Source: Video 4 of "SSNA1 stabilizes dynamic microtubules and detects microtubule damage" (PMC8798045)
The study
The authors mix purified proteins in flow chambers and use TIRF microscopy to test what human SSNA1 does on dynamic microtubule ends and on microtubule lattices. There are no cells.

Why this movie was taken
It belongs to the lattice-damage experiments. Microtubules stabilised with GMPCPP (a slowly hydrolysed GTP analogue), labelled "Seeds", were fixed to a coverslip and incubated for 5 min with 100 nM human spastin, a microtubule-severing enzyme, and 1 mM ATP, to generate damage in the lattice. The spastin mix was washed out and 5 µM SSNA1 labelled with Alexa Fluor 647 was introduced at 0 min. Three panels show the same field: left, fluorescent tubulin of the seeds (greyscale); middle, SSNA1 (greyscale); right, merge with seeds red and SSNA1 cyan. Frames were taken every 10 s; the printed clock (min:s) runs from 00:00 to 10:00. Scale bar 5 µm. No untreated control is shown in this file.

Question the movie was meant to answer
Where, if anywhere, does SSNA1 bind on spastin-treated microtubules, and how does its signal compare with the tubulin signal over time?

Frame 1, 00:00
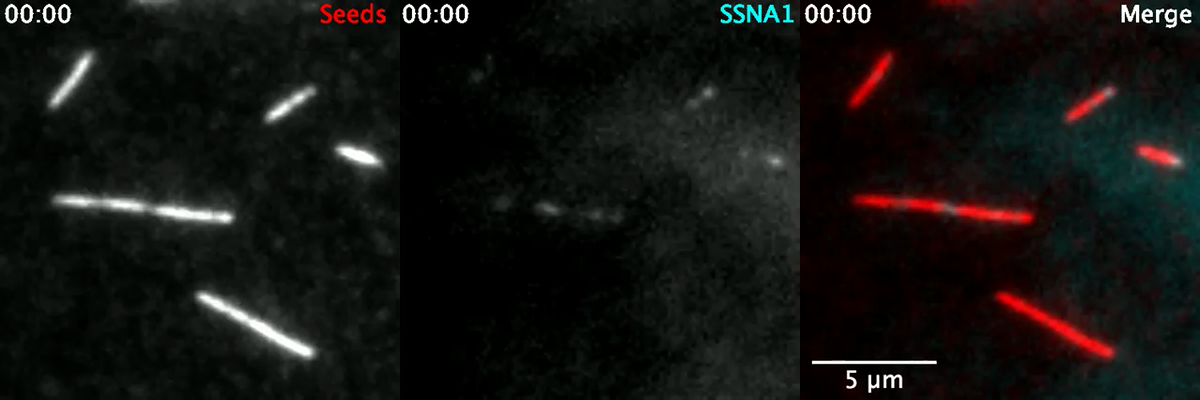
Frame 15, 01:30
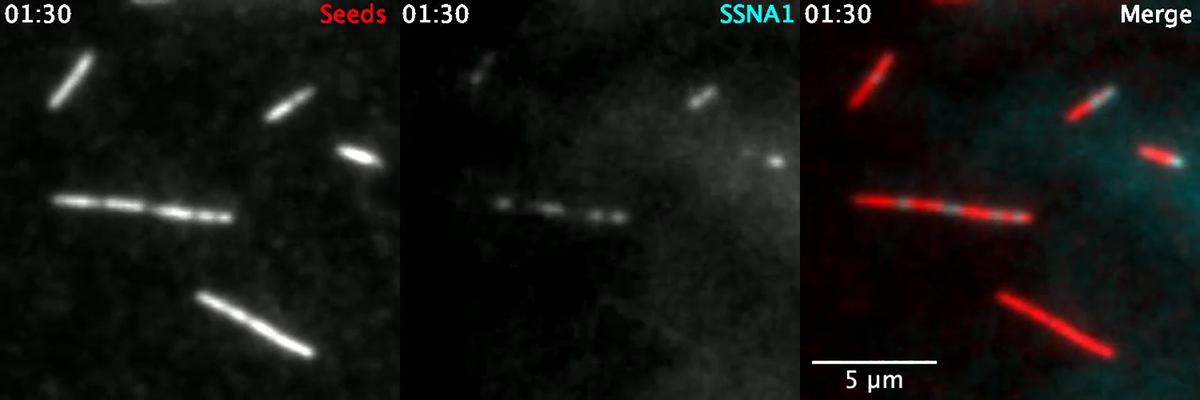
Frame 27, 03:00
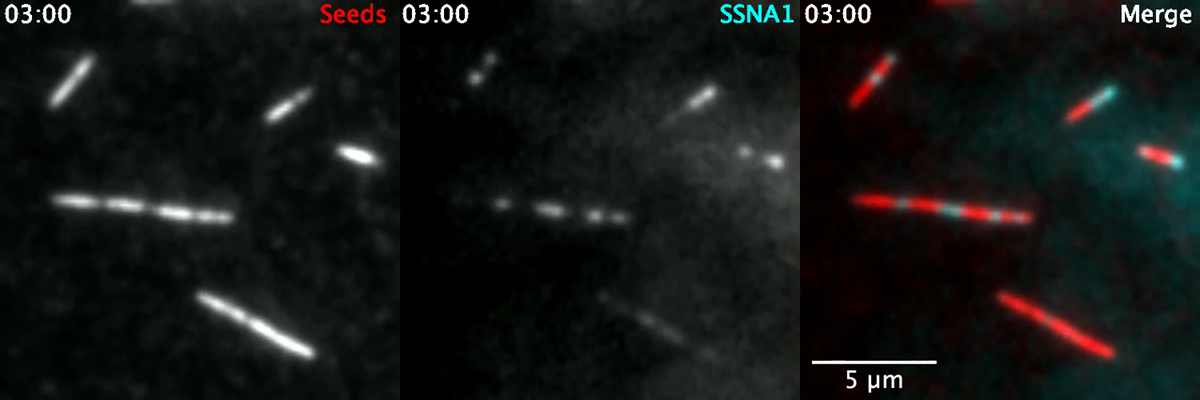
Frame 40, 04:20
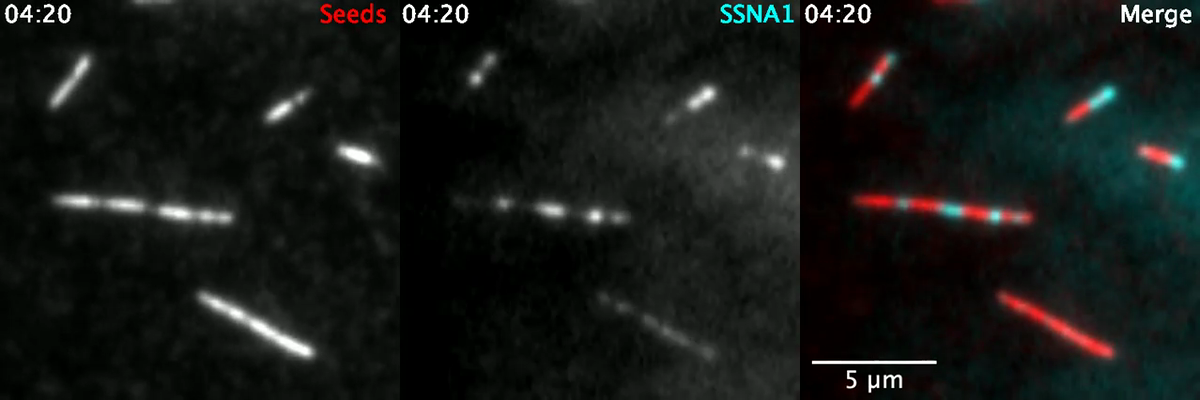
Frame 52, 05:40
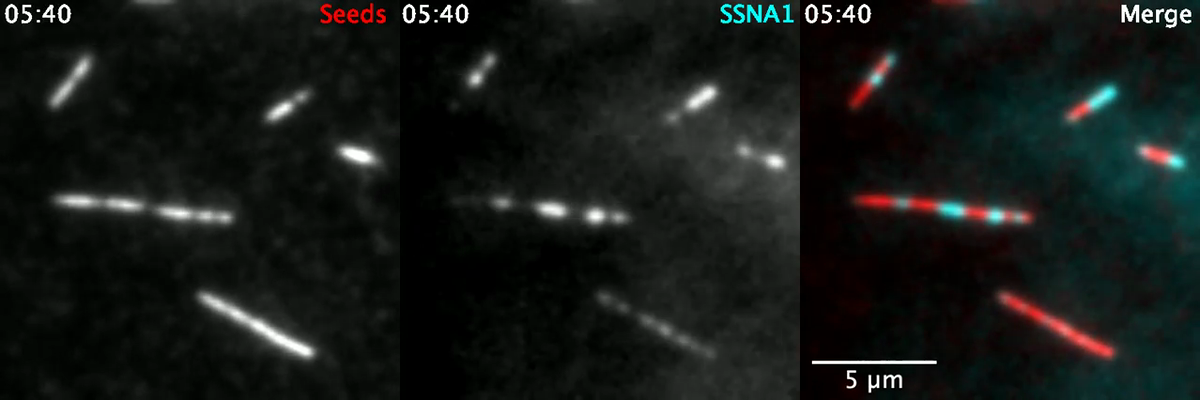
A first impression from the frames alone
Tubulin signal keeps falling under SSNA1 for minutes after spastin washout. Seen: tubulin dims by roughly 30-60% where SSNA1 accumulates strongly and by about 5-20% on sparse stretches. The third and tip dips are shallow at 00:00 and deepen as SSNA1 loads. Neighbouring lattice on the same filament fades less, so uniform bleaching or focus drift does not explain it. Known: GMPCPP lattices should depolymerise only slowly, and spastin needs ATP to extract dimers. Inference: openings may enlarge by dimer loss from exposed edges, residual spastin may still act, SSNA1 may itself loosen or displace tubulin, or Alexa 647 may quench the tubulin dye. If real loss, SSNA1 tracks or promotes ongoing damage instead of marking fixed old damage.

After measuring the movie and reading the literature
Tubulin dims where SSNA1 loads: loss or quenching?
On microtubules damaged by the cutting enzyme spastin, tubulin signal keeps fading for ten minutes mainly where fluorescent SSNA1 piles up, but this one movie cannot separate real loss of tubulin from SSNA1's dye dimming the tubulin dye, and the paper already plots the fading without discussing it.

The tests that would settle the cause are missing: no movie shows spastin-damaged seeds without SSNA1, with unlabelled SSNA1, or after bleaching Alexa 647. What follows is one field of 5 seeds.

When spastin pulls tubulin out of a stabilised microtubule it leaves thin places, and SSNA1 collects there. The fading at those places is real. Tubulin falls to 0.45 at the third site of the long seed, 0.56 at the fourth and 0.41 on the SSNA1-rich half of the upper-right seed, against 0.82-0.97 on sparse stretches. The third gap deepens from 0.54 to 0.22 of its neighbouring peak, and that peak holds. The tie between fading and SSNA1 holds along 4 of 5 seeds; the lower-right one shows none. Early clipping of bright lattice exaggerates the contrast, but the paper's linescans of this same seed keep it.

The cause is open. In the interior, tubulin fraction follows local SSNA1 (R2 0.77) and time adds almost nothing. That suits an optical effect, in which Alexa 647 on SSNA1 drains energy from a nearby red dye. A labelled tau does this to a microtubule-bound dye. The seed dye is not stated here; TAMRA is inferred. But SSNA1 filling space as tubulin leaves would draw much the same curve, and time with initial damage reaches R2 0.67.

Several measurements go against simple quenching. In 8 of 12 sites the loss ran ahead of the SSNA1 loading. Initially damaged sites lost more for the same gain. Frame-to-frame changes did not mirror each other. In Video 6, coated microtubules were only about 17% dimmer than bare ones, with overlap. Near seed ends tubulin fell with time at equal SSNA1, and edges moved inward at 9 of 9 measurable ends, though dimming alone could shift a threshold. ATP accompanied the buffer in spastin experiments, so leftover spastin is possible.

SSNA1 stripping tubulin by itself is unlikely. On undamaged seeds with 488-SSNA1, integrated tubulin stayed at 0.96-1.04; a narrower measure fell to 0.85-1.00, but least where SSNA1 was highest. Coated microtubules also outlasted spastin in Video 6.

I put quenching at 45% and real loss at 42%, which is close to a tie. Fig. 5C already plots the deepening dips and the text does not discuss them. Until the controls exist, late dip depth should not be read as amount of damage.

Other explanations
1. Real dimer loss from exposed edges, by dissociation or residual spastin, with SSNA1 marking the openings (about 42%, essentially level with quenching).
For: near seed ends tubulin falls with time at matched SSNA1 (0.95, 0.83, 0.75, 0.67 at 700-1000). Tubulin edges move inward at 9 of 9 measurable ends at the lower threshold, 0.3-8.5 px (0.01-0.35 µm) in 10 min. Damage-rich sites lose more per SSNA1 gained and often lose early. Methods say imaging buffer carried 1 mM ATP whenever spastin was used; ATP or spastin remaining after washout is inferred. SSNA1 filling space as tubulin leaves would also give a single curve of tubulin against SSNA1.
Against: in the interior, time adds almost nothing once SSNA1 is known. Dimming alone also moves a fixed-threshold edge inward, so shortening is not proven. No buffer-only control.

2. SSNA1 itself loosens or displaces tubulin (about 6%).
For: the spatial tie only.
Against: on undamaged seeds with 488-SSNA1, integrated tubulin stays at 0.96-1.04 with no end shift beyond about 1 coarse pixel on 5 of 5 lines. A narrower ridge measure on the same movie does fall, to 0.85-1.00 over 7 segments, but tubulin is kept better where SSNA1 is higher in 5 of 5 testable segments (rho 0.56 to 0.92), the opposite sign. In Video 6 tubulin outlasts spastin on coated microtubules (0.16-0.36 against 0.00-0.09 on isolated uncoated ones; one coated trace included a crossing uncoated one). Rate correlations give no consistent order.

3. Bleaching, focus or display alone (about 7%).
Against: neighbouring lattice stays at 0.85-0.97 while gaps reach 0.45; Fig. 5C keeps the contrast.

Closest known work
Nearest: PMC8798045 (source, opened): same data, deepening dips plotted in Fig. 5C. Left as new: only the remark that they deepen, and the measured dependence on SSNA1.
PMC7280784 (CLASP, opened by passages): CLASP recognises laser-damaged lattice and inhibits disassembly; tubulin signal then recovers with free tubulin. Differs: repair, not further loss.
PMC13229199 (spastin nanodamage, opened by passages): spastin extracts dimers, soluble tubulin repairs; says other proteins could enlarge damage and cites SSNA1 as recognising and protecting damaged lattice. Differs: spastin and tubulin present.
PMC6618852 (katanin, opened by passages): katanin-driven depolymerisation of tail-less Taxol microtubules does not need ATP. Different enzyme.
PMC4159876 (tau FRET, opened by passages): labelled tau quenches a microtubule-bound dye, 47% efficiency. Precedent for quenching; different dyes.
PMC12350680 (SSNA-1 structure, opened by passages): returned passages hold no tubulin-loss result.
PMC7611741 (motors remove dimers; not opened, abstract opening only).

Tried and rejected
Uniform bleaching or drift: rejected. Taking the smaller fade at bright peaks at face value: rejected because of clipping, then checked against Fig. 5C. Lead-lag analysis of rates: inconsistent between sites, so no order is claimed. SSNA1 rise at the upper-left tip as a natural quench test: no tubulin drop; an aggregate need not touch the lattice, so weak evidence against quenching. Automatic tracing of Video 6 merged crossing microtubules; initial brightness redone on hand-drawn lines. Fig. 4 video 1 gave 0.85-1.00 by a narrow ridge and 0.96-1.04 by a wide profile, perhaps through slight defocus (inference). My first version gave only the wide profile, called all 5 seeds positive and mixed two edge thresholds; all three are corrected.

